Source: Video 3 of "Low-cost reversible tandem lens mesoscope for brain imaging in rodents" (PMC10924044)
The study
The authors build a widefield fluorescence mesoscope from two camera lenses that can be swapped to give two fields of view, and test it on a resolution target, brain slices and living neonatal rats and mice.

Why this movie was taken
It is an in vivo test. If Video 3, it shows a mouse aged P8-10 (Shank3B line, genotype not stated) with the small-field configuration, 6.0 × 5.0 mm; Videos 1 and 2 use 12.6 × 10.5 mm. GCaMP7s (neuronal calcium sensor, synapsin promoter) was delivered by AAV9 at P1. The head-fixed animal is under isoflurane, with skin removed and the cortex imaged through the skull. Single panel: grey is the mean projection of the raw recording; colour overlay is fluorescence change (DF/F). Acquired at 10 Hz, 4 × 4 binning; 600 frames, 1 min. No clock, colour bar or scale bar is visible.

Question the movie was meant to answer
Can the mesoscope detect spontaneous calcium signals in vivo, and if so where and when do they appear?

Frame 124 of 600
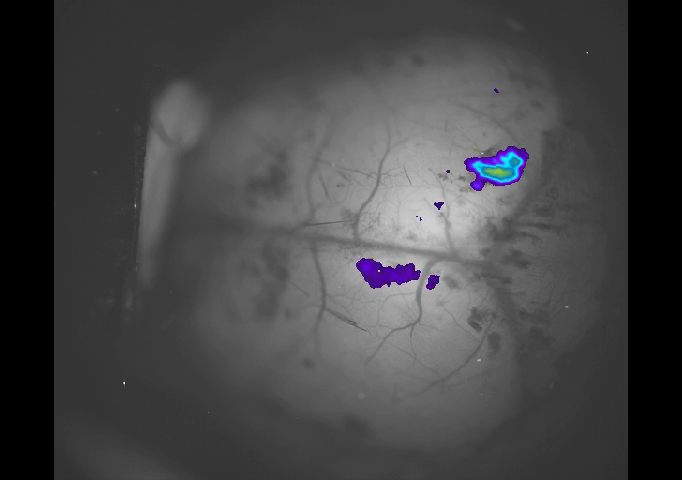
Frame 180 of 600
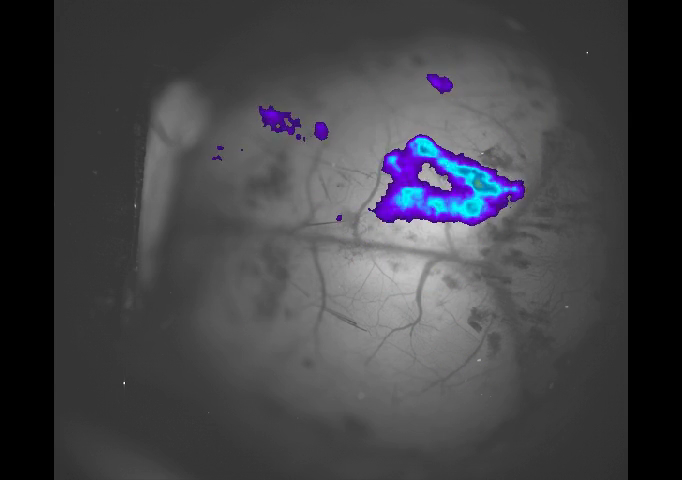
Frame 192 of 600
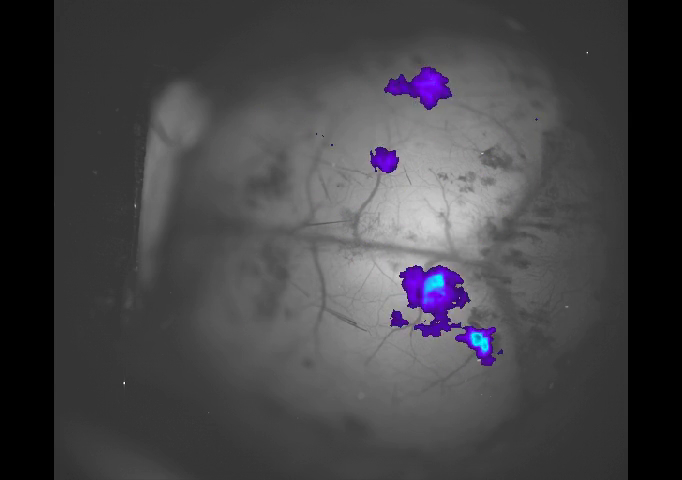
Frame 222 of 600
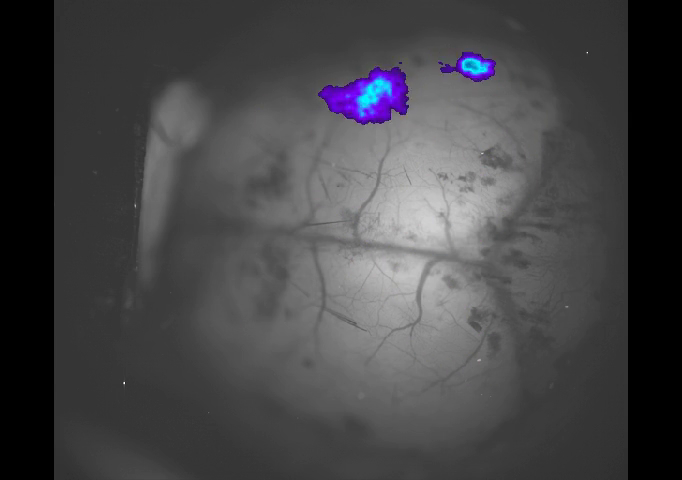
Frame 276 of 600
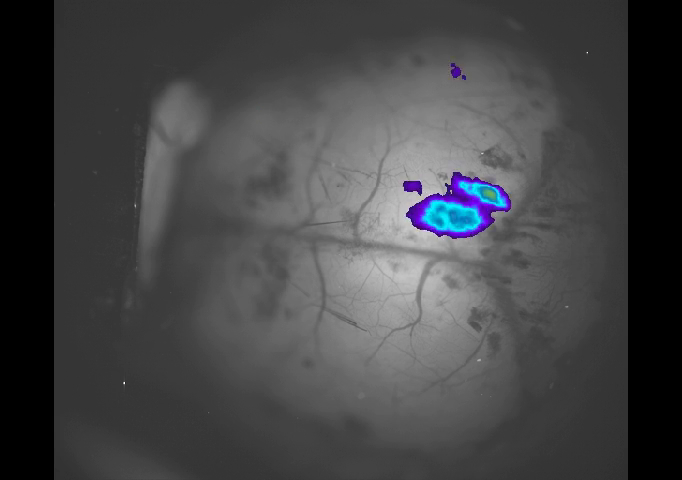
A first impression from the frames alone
The ring begins as two converging bands, as expected if one input drives two mirror-image maps. Seen: at frame 177 the activity is an open V. A medial and a lateral band diverge anteriorly and meet posteriorly; by 180 the anterior end closes and encloses a quiet core. The core fires strongly in 390-402, so it has working sensor. Established: neighbouring visual areas carry mirror-reversed retinotopic maps, so a moving retinal stimulus can activate two bands that converge at their shared border. Inference: the ring may be two maps reading one retinal wave, with the core representing visual field the wave had not reached, rather than inhibited tissue. The two-lobed burst split by a seam (276) could be another pairing of this kind. This is an alternative to the inhibition and burst-sweep explanations in the notes.

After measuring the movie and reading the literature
Two activity bands close a brief cortical ring
In one event in one anaesthetised baby mouse, two bands of cortical activity joined into a faint ring around a less active centre, but they lit up in place without moving as mirror images, so the film gives no positive evidence that one eye wave was being read by two mirrored maps.

The tests that would settle the cause, a visual map of this animal and silencing of its eyes, cannot be run here. The movie is the neonatal mouse of Fig. 7, large field.

The first reader saw the event correctly. At 17.7 s two bands form a V open towards the front of the brain, and by 17.9 s the front closes around a weaker patch. This happens once in 60 s. The closure is fragile: the ring is closed with a 5-7% cut-off and open at 8% and above, so the two bands are firmer than the ring. The patch is working tissue, as bright as its surroundings and active in three other events. It may not have been silent, because values under about 5% are hidden.

The start was missed. A medial anterior spot, then a lateral one at 17.2 s, formed a bar where the ring later closes, and the medial arm grew backwards one frame before the lateral arm appeared.

The mirror-map idea predicts linked, mirrored movement. Both bands brighten and fade nearly in place. Along their length they differ: the medial arm sweeps backwards at about 6.5 mm/s, whereas the lateral arm lights almost at once. At least four of seven medial events lack the lateral band. In the suggested second pair one lobe follows the other by about 0.6 s. The sweep is also far faster than the 150-200 um/s of retinal waves.

Retinal drive is not disproved. A slow wave crossing the bands would shift them only 4-5 pixels, close to the error, and the lateral arm does shift 4 pixels inward at one point. All three lateral-mid events overlap medial ones. Retinotopic spontaneous activity in several visual areas is already described, and induced discharges light matching map sites in place.

I first favoured fixed compartments. A shift test narrows that: the lateral band returns in place in one of nine other events, and the medial mask fits well in three of nine. A second mouse movie has a bar that becomes a C around a mostly quiet centre, but its upper arm spreads and the centre partly fills. The rat movie shows no two-armed ring.

So what is seen is one event with two in-place bands. Cause, areas and inhibition are untested; mirrored maps remain about 15% likely. Figs 6-8 do not show this moment, and the text read does not discuss it.

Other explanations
1. One retinal wave read by two mirror-image maps (about 15%).
- For: arms meet posteriorly, start within about 0.1 s of each other and last similarly; lateral-band activity overlaps medial-band activity in 3 of 3 lateral-mid events; the core can fire; retinotopically patterned spontaneous activity in V1 and higher areas is reported at P5.
- Against: no mirrored sideways movement, different along-arm timing, and at least 4 of 7 medial events without the lateral band. At 267-287 the second lobe lags about 0.6 s. The medial sweep is over 30 times the 150-200 um/s retinal speed, ignoring retina-to-cortex magnification.
- Not excluded: a retinal-speed wave crossing the arms for 0.6 s would shift only 4-5 px (inference), so the test is weak. The 4 px inward shift of the lateral arm at x=455 is of that size. Area identity is unknown; the medial arm may be retrosplenial (inference).

2. Isoflurane-related travelling burst (about 20%).
- For: 1.5-2.5% isoflurane, about 1 s, mm/s spread.
- Against: band shape and focal confinement. No awake comparison exists.

3. The closed ring as a product of the display cut-off (about 15%).
- For: closed only at 5-7%, never at 8% or above; hole partly fills at 179 and 181.
- Against: this removes closure, not the two bands; normal raw brightness and later activity rule out a dark or sensor-free patch.

4. Active inhibition of the core (about 5%). For: a gap between active bands. Against: decreases cannot be seen in this display.

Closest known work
Nearest opened: PMC10149680 (passages read), a review stating that at P5 spontaneous activity in V1 and higher visual areas reflects retinotopy and arrives by separate thalamic routes, with cortico-cortical spread strong by about P10. Same: one input expressed in several maps. Differs: no band pair or quiet core in the passages read. Left as new: only the shape and timing of one event, without area identity.
PMC5550430 (passages read): induced seizures and interictal events in awake mice start as standing waves at matching sites of V1 and higher areas. Same: in-place, simultaneous activity at separate sites. Differs: evoked epileptiform activity, with area maps.
PMC4861735 (passages read): retinal wave speed 150-200 um/s.
PMC5611364 (passages read): retinal waves drive early visual cortex; awake recordings.
PMC12633556 (passages read): retinal wave properties by age.
PMC4458613 and PMC11116703 (search abstracts only): visually evoked retrosplenial activity; retrosplenial activity under anaesthesia.
Ackman 2012, PMC3962269: not available. Murakami 2022 and Gribizis primary reports not opened, so priority is not established.

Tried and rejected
Dark pigment or vessel hiding activity: hole is as bright as the ring.
Core lacking sensor: it fires in three other events.
Mirrored sideways motion: not found, sensitivity only a few px.
Obligatory pairing: absent in at least 4 of 7 medial events.
My own claim of fixed compartments: shift test supports lateral reuse in 1 of 9 other events, so narrowed.
Closed ring as a robust feature: fails at 8% and above.
276 burst as a simultaneous pair: lag about 0.6 s.
Video 3 as the source: rejected.
Vessel registration of SD002: no convincing match by eye.
Duplicate-frame count: uninformative, frames without overlay are identical.

